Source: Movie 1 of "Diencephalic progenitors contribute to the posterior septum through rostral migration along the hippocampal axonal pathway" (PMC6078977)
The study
The authors ask where neurons of the posterior septal nuclei of the mouse forebrain come from. They label cells of the thalamic eminence (TE), a transient structure at the rostral end of the embryonic diencephalon, and follow them using marker staining, in utero electroporation and slice culture.

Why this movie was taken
It is the live-imaging part of the work. The TE was electroporated at E12.5 with a plasmid expressing EGFP (pCX-EGFP) in wild-type ICR mice. At E17.5, sagittal forebrain slices (350 µm) were cultured and the septal region was filmed by confocal microscopy. Green is GFP, marking electroporated cells and their descendants; there is no other marker. Single panel, no printed clock, labels or scale bar. The methods give four optical sections 15 µm apart, every 15 min for 6 h; the file's frame count does not match this exactly, so time per frame is unsure. Slice orientation in the frame is not marked. The paper has two such movies; the match to this one rests on file order.

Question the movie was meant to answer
What do GFP-labelled cells in the septal region do over several hours: do they change position or shape, and if so, in which direction?

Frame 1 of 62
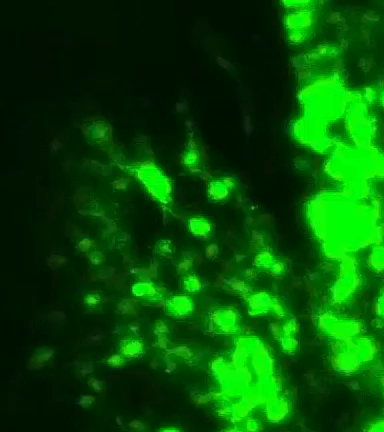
The thalamic eminence is a transient progenitor zone at the front of the embryonic diencephalon, where it meets the telencephalon. Like other ventricular zones, it would be expected to divide at the ventricle and release newborn neurons that travel by extending a leading process and then pulling the nucleus and soma after it. The question is whether cells from this source move into the posterior septum, crossing from diencephalon to telencephalon. The EGFP plasmid entered eminence cells at E12.5, so GFP five days later marks those cells and their descendants. It does not report cell type, and because dividing cells dilute the plasmid, the brightest cells are probably those that took up many copies or stopped dividing early.

At this moment the labelled population is split between dense aggregates, too saturated to resolve single cells, and a looser field of separate somata across a poorly labelled gap. Such scatter would fit dispersal from a packed stream, but one frame cannot show direction. The clearest candidate migrant is a large spindle-shaped cell with a tapering process at each end, the thicker one pointing away from the aggregates. A smaller cell nearby also bears a thin process. Most others look round, so they may be settled, pausing, or extending processes out of the optical sections.

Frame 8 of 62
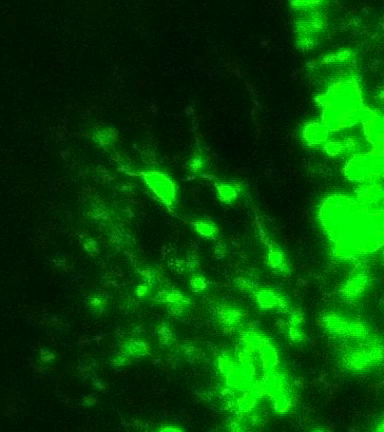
Most labelled cells keep their places among their neighbours over this interval. The slice itself deforms, carrying the large aggregate further than the scattered cells and slightly widening the gap, so that displacement is not migration. What changes is cell shape. A cell that was a compact body at the edge of the gap, with a small lobe at its rear, is now teardrop-shaped, with a long tapering process running away from the lower aggregate and past a neighbouring soma. This is the form of a migrating neuron, which in other brain regions extends a leading process, steered by actin and microtubules, before the nucleus follows. Its soma has advanced little, if at all, so it may be in that exploratory phase.

The process may not be new, because a faint haze lay along its path earlier and several somata deeper in the field blur or dim, suggesting a focus change. The large spindle cell stays put, its thicker process still pointing away from the aggregates. Its thin rear process reaches a neighbour that now looks more pointed, so that process could belong to either cell. Behind it, a speckled round body loosens into a cluster of fine grains, probably a labelled cell breaking up or a phagocyte carrying GFP debris.

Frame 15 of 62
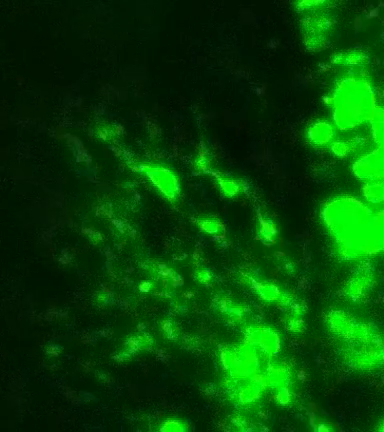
The teardrop cell now migrates. Its soma advances about one cell length along its leading process, away from the lower aggregate and relative to its neighbours, and most of that distance is covered in a single step between successive images. The earlier note's exploratory phase has given way to translocation of the cell body. The process ahead shortens while its far end stays near the same neighbour, so the soma is moving into a path already laid down. Behind it, a faint tail reaches a small bulb near the soma's old position, and the link then fades. That bulb was already a lobe on the cell's rear in the first frame, so it is more likely a second small cell left behind than a piece of the migrating one; the link could be a thinning trailing process.

In other migrating neurons, dynein pulls the nucleus forward along microtubules while actomyosin contracts behind it; similar machinery probably acts here. The cell just below shows a clearer process pointing away from the lower aggregate, but its soma barely advances. The large spindle cell and most others hold position, so migration is not synchronous. The granular body among the scattered somata fades almost completely, as debris being cleared or leaving the focal plane would.

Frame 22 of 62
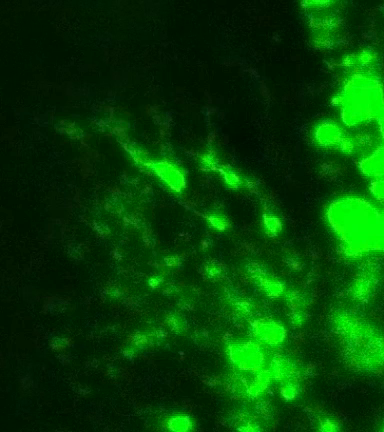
The migrating cells are now in a slower phase. The teardrop cell, which had just advanced about a cell length, moves only about a quarter of a soma length. Its soma is rounder, and its leading process persists as a faint arc to the neighbour ahead. Such pauses are typical of saltatory neuronal migration, where nuclear jumps alternate with rest. The bulb left behind stays in place with no visible link, as expected of a separate cell.

That neighbour creeps forward by less than a soma length, closing on the cell in front. The large spindle now begins to inch forward: its rear edge draws away from the cell behind and the thin link between them lengthens, while GFP fills more of its thick leading process. Cytoplasm may be moving forward, as in the swelling that precedes nuclear movement in other migrating neurons, although a focus change could add to the brightening. The cell behind becomes pointed where the thin link joins it, so that link is more likely its own leading process, though the junction remains unresolved. At the lower aggregate, an oval cell on the side facing the scattered field and a round one at its far edge become separate from the mass. They shift little and the aggregate dims, so they may be resolved rather than newly released.

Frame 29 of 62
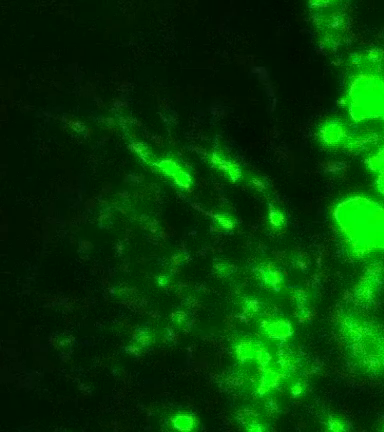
The labelled neurons again move singly, in small steps. The clearest step is in an elongated cell above the lower aggregate: after only creeping, its soma shifts about half a cell length along its process, away from the aggregate, and rounds up as the process is lost from view. That fits the soma moving into its leading process, but other deep cells change appearance at the same moment, so a focus shift may contribute.

The teardrop cell creeps forward, and a distinct swelling now sits in its leading process. In other migrating neurons, the centrosome enters such a swelling before the nucleus follows (PMC7490296), so this cell may be preparing another jump, although a second cell there is possible. The neighbour ahead closes further and now abuts the cell in front.

The large spindle's leading process also condenses into a distinct small body ahead of the soma, which could be its own swelling or another cell on the same path. The soma itself shows a waist between two lobes and advances only slightly. This could be a deforming nucleus and shifting cytoplasm, or two overlapping cells; division is not demonstrated. The thin link remains anchored to the pointed cell behind, supporting its identity as that cell's leading process.

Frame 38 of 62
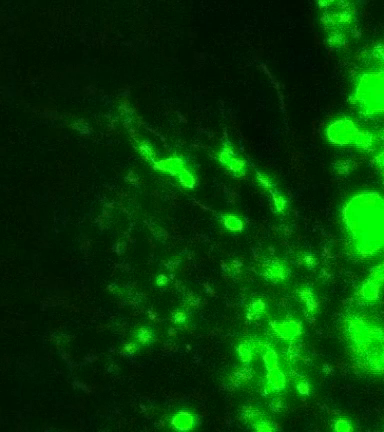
The teardrop cell advances again, and this time the sequence can be followed. Its soma stretches toward the swelling in its leading process, then moves up by about two thirds of a soma length in several small steps rather than one leap. The swelling holds its place relative to drifting neighbours, so the gap between them shortens. This strengthens the earlier prediction and fits two-stroke migration, in which, in other neurons, dynein-driven microtubule pulling and rear actomyosin contraction draw the nucleus toward the swelling. A separate cell at the swelling remains possible. A faint haze stays at the vacated site, perhaps a deeper cell uncovered.

The abutting pair ahead barely advances, but its front tip now carries a clearer thin process pointing away from the aggregates. The whole field sharpened at once early in this interval, so refocusing probably revealed it.

The large spindle soma kinks at its waist without separating and barely advances, though its distance from the cell behind grows a little more; overlapping cells remain as likely as nuclear deformation. The cell behind rounds up, its thin link still attached.

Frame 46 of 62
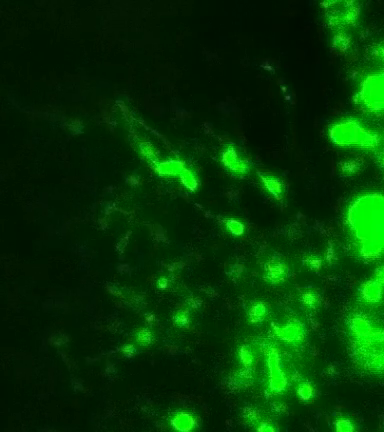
The teardrop cell now jumps. For most of the interval its soma and the swelling ahead stay as two bodies joined by a short neck; then the soma closes the gap quickly, the two merge into one spindle with a pointed rear, and the cell shortens into a compact teardrop. This favours a true swelling of the leading process over the separate cell I kept open, though close apposition of two cells is not excluded. The long wait and fast finish fit saltatory nucleokinesis, with rear actomyosin contraction probably driving the final step and drawing in the tail. The cell now points at the pair ahead, which barely advances and loses its fine front process to retraction or focus.

A faint cell in the gap beside the large aggregate makes a similar move: its rear spot joins a streak ahead, and the body gathers at the forward end. The oval cell beside the lower aggregate now bears a process pointing away from the mass, and an elongated cell near it rounds up without clear travel. The large spindle's two lobes remain joined at the kink, and the cell behind keeps its thin link.

A long isolated neurite in the sparse gap abruptly breaks into beads at its end. The beads are brighter than the intact neurite was while the rest dims, and nearby cells stay equally sharp, so early fragmentation, perhaps under culture stress, fits better than loss of focus.

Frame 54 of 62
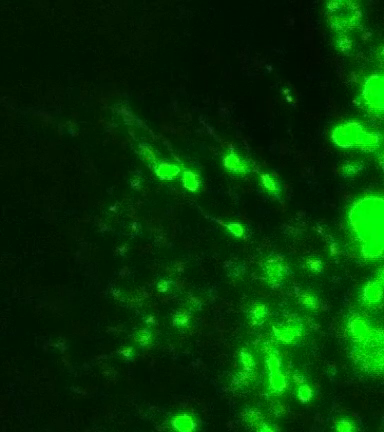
The large spindle now resolves into what are probably two cells in contact. Its lobes stay joined at first, then the junction narrows to a thin neck and almost parts as the rear lobe rounds up, and a fine process runs from that lobe past the front one. This corrects my treatment of it as one migrating cell and weakens the deforming-nucleus reading. The waist persisted for a long time without mitotic rounding, so late cytokinesis is unlikely.

The cell behind does not advance, but its soma tapers smoothly into the thin link, strongly supporting that link as its own leading process, probably taking in cytoplasm before a possible move.

The teardrop cell narrows and only creeps forward, as expected after a jump. The pair ahead compacts and its fine front process returns along the same path, making focus a better explanation than retraction.

The beads on the isolated neurite grow brighter and rounder while the stretch beyond them stays dim, as if its cytoplasm were collecting into them. Late in the interval the fine branches on the other side of the field also collapse into separate bright points. Two sets of processes beading at different times, with somata no less sharp, favours fragmentation, probably from culture stress, over loss of focus.

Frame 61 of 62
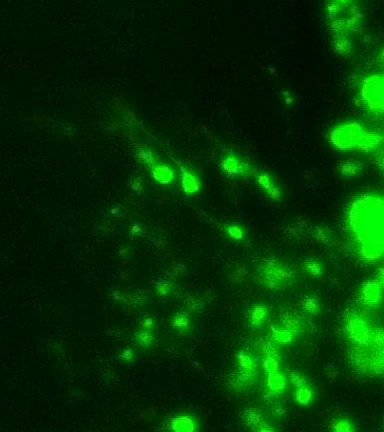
The faint cell in the gap beside the large aggregate probably translocates again: its soma stretches toward a dimmer spot ahead, then fills it and rounds up, leaving its old place dark. The step is a little under one soma length, away from that aggregate, in the familiar order of extension, soma transfer and compaction. It also blurs, so movement in depth may contribute.

The teardrop cell elongates into two lobes, its front edging forward while its rear holds. This may begin another migration cycle, with a swelling or squeezed nucleus ahead, but it has not jumped.

The former large spindle now shows a clear gap: the front cell rounds without advancing, while the rear becomes a teardrop whose own leading process passes alongside it. This strongly supports two cells.

The cell behind rounds up instead of moving as I anticipated; its process persists but thins and fades. Most neighbours stay put, so migration remains intermittent and cell by cell. The points left by the fine branches keep brightening, consistent with continued fragmentation there.

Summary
The thalamic eminence produces posterior septal neurons, which migrate rostrodorsally along the postcommissural fornix (PMC7239880). GFP here marks cells electroporated at E12.5 and their descendants, not their type. The file repeats images: its frames hold about 27 distinct ones, so at 15 min each the movie spans about 6.5 h, close to the 6 h described, or roughly 6 min per file frame. The last frame is blank.

Labelled cells beside dense aggregates moved singly and intermittently. The teardrop cell showed a leading process by frame 8, translocated its soma about one cell length by frame 15, and slowed by frame 22. A swelling appeared ahead by frame 29. The soma approached it in small steps by frame 38, then merged with it in a fast jump by frame 46. By frame 61 the cell was elongating again. This sequence fits saltatory nucleokinesis, although the motors were not visualised. The neighbour ahead crept forward and abutted another cell by frame 29. The large "spindle" inched forward and proved to be probably two cells (frames 54–61). Most other cells held position apart from slice deformation. Some fine processes beaded late in the movie.

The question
The movie answers partly. Some labelled cells change both position and shape. The teardrop cell travels roughly three soma lengths after allowing for drift, mainly between frames 1 and 46 (about 5 h), away from the lower aggregate and along the edge of the sparse gap. Its neighbour advances nearly one soma length in a similar direction by frame 31, and the elongated cell above the lower aggregate about one by frame 38. A faint cell beside the large aggregate makes two steps (frames 46 and 61). Several nearly stationary cells point their leading processes the same general way. In the study's second movie, a cell likewise follows its leading process for several soma lengths along an aggregate's margin.

The anatomical direction is not established because slice orientation is unmarked. Nor does the movie show cells leaving the eminence or crossing into the septum, and focus changes and uneven stretching of the slice limit confidence in the weaker movers.

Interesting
1. *Shared path.* The teardrop cell advances along a process that reaches its neighbour, and both travel similarly (frames 8–46). Cells may use one another, or a common fibre, as substrate; loss of the postcommissural fornix stalls posterior septal neurons, and their clusters suggest they may also migrate in association (PMC7239880). Confidence is moderate for the shared path, low for guidance. Label fornix axons and radial glia, then ablate the neighbour and see whether the follower stalls or turns.

2. *Swelling before soma movement.* The swelling stays in place until the soma merges with it (frames 29–46). It may hold the centrosome and pull the nucleus by two-stroke migration, as in other neurons (PMC7490296). Confidence is moderate, since a second cell remains possible. Co-express nuclear and centrosome markers, and inhibit myosin II or dynein.

3. *Polarised but stalled cells.* The cell behind the former spindle keeps a leading process yet scarcely advances (frames 15–61). It could be pausing, awaiting a signal, settling with the process becoming an axon or dendrite, or stressed. The last is possible because an isolated neurite (frame 46) and then a set of fine branches (frame 54) turn into bright beads without loss of focus nearby. Confidence in the stall is high, in its cause low. Film longer with deeper stacks, add viability dye, and stain afterward for migration and maturation markers.

